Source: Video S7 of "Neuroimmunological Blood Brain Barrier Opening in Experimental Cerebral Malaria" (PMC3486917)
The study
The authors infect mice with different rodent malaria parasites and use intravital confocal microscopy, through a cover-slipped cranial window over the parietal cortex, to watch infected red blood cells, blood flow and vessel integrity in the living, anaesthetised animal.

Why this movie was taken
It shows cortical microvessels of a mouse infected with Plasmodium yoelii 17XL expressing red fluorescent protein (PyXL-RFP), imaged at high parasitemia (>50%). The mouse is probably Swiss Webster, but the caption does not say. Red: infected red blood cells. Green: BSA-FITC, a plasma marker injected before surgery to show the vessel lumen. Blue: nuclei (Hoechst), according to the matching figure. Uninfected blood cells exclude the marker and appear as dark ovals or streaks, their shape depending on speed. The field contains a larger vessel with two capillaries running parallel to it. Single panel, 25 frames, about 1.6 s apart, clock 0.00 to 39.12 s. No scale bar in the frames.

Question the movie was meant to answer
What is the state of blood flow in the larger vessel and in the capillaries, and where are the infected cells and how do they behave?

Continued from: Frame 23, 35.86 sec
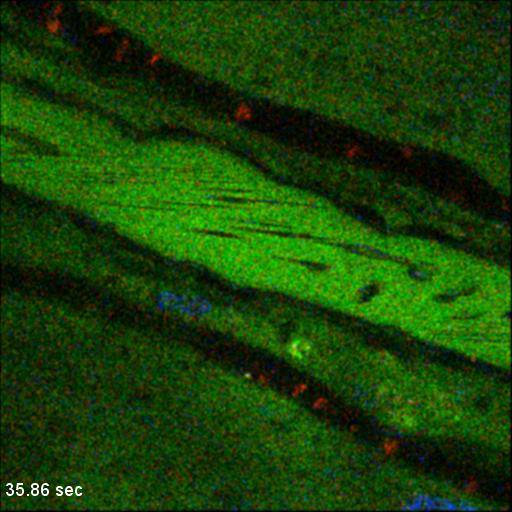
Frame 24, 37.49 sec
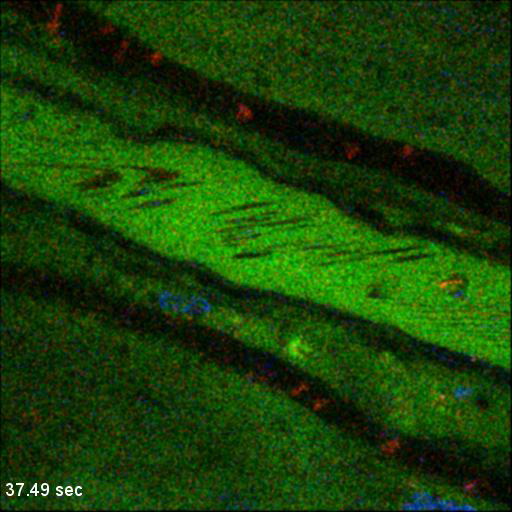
Blood in the larger vessel makes another long backward stroke, nearly matching the one at 29.34 s. After a thin forward streak, two broad shadows with faint RFP mark the slowdown. More than ten neighbouring cells, several with Hoechst, then tilt backward together, before compact cells mark the next stop and fast forward streaks return. If scanning fills most of the 1.6 s, the backward phase lasts just under 0.3 s. It starts much earlier in the scan than the last three turns, so the rhythm is not steady. Breathing could lengthen some cardiac backstrokes, but that is a guess.

At the second stop, one compact cell shows bright RFP with a separate Hoechst spot: a clearly infected cell, still mobile at the turn.

Capillary infected cells keep their places, and BSA-FITC stays out. One near the end of the lower capillary shows Hoechst with its RFP, brighter now than in most frames but weakly present before, so this is probably parasite DNA flickering with noise or focus.

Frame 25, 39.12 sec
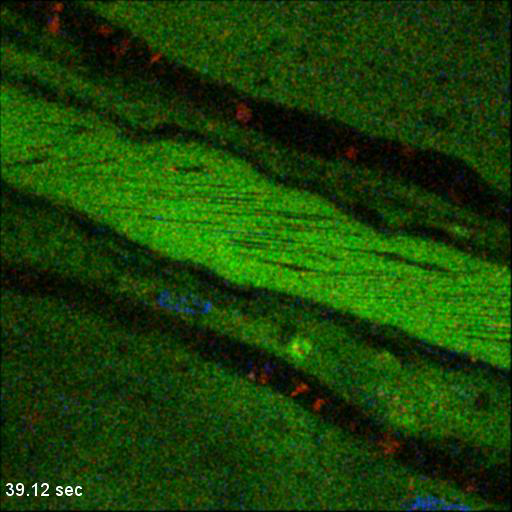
Blood in the larger vessel comes out of a backward stroke, nearly stops, then races forward, brakes and races forward again. A few early shadows tilt backward, and a compact cell with RFP at one end marks the stop. Many thin forward shadows follow, two thicken as their cells slow, and fast streaks return without a clear second reversal. If scanning fills most of the 1.6 s, the slow phases are about 0.3 s apart, so the rhythm stays uneven.

Infected capillary cells keep their places and BSA-FITC stays out. Hoechst beside RFP is bright again in a lower-capillary group that has flickered since early frames.

Over 39 s, the larger vessel stays open and oscillates, carrying infected cells freely. By shadow tilt, forward strokes fill roughly twice as much scan time as backward ones and are about twice as fast, so blood advances on balance; how much is delivered is unknown. The capillaries show no perfusion and hold their infected cells. Other work reports red cell adherence in brain microvessels with this strain (PMC1343570), yet these mice die of hyperparasitemia without neurological impairment in another study (PMC4256476). Immobility here cannot separate adhesion from obstruction or lost driving pressure.

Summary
Heart-driven pressure normally pushes plasma and red cells through cortical vessels, and oxygen leaves through the capillaries. Here the two vessel types behave differently. From 0.00 to 39.12 s the larger vessel stays open and filled with BSA-FITC plasma, but its blood surges, slows and reverses. Cells leave thin forward streaks, compact shapes and backward-tilted shadows. A V-shaped shadow already marks a reversal at 0.00 s, most cells move backward at 3.26 s, one infected cell turns back within a single scan at 13.04 s, and the longest backward strokes come at 29.34 and 37.49 s. If scanning fills most of the 1.6 s, swings last tenths of a second, with no steady rhythm. By shadow tilt, forward strokes are about twice as fast as backward ones and fill roughly twice as much scan time, so blood advances on balance. Infected cells brake and turn with their neighbours (30.97 s), so plasma probably carries them passively.

The parallel capillaries contain almost no marker throughout. Their RFP-positive cells keep order and spacing, with changes in brightness that probably reflect noise or focus. Only a pinpoint three-channel particle at the lower capillary's margin creeps, by about half an infected cell's width. Flow there had probably failed before imaging, and pressure swings next door never restarted it.

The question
The movie answers this partly. It clearly shows moving blood in the larger vessel and no visible perfusion in the capillaries: every frame lacks capillary plasma entry, and 0.00, 22.82 and 39.12 s show the same infected cells in place. Infected cells are stationary in the capillaries and mobile in the larger vessel (13.04, 30.97 s). Larger-vessel flow oscillates (3.26, 13.04, 22.82, 29.34, 37.49 s) with a probable net forward advance, but the volume delivered cannot be measured. The movie does not show why the capillaries stalled or when. Adhesion, packing by other cells, external compression or lost driving pressure could each hold cells still, and one optical plane without an uninfected mouse cannot separate them. Companion recordings of the same parasite show marker-filled small vessels with moving cells, so marker-free stalled capillaries are not found everywhere in this infection.

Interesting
1. *Reversing flow in an open vessel.* Raised downstream resistance, brain swelling or a failing circulation could cause it. I am confident of the reversals, but not of the cause. The swings of 0.3 to 0.5 s match neither breathing (0.6 to 0.8 s) nor heartbeat (0.13 s) of mice under isoflurane (PMC4858227); ketamine and xylazine nearly halve heart rate (PMC10697927), so a slowed heartbeat is possible. Fast line scans with ECG, breathing and intracranial pressure recordings, upstream and downstream, would test this.

2. *Marker-free stretches between capillary infected cells.* RFP-positive cells fill only part of these channels, so uninfected or weakly labelled cells probably account for the rest; the channels stay wider than one infected cell, so full collapse is unlikely. The exclusion is clear; its cause is a guess. Labelling all red cells and endothelium, with z-stacks and electron microscopy, would show what fills them, and anti-adhesion antibodies given before stalling would test binding.

3. *Moving cells with Hoechst but little RFP (22.82, 29.34, 35.86 s).* They could be infected cells with weak reporter, leukocytes or young red cells with DNA remnants. The signal is seen repeatedly, but cell identity is uncertain. Flow cytometry of blood for RFP, DNA, CD45, CD71 and Ter119, alongside smears, would tell them apart.

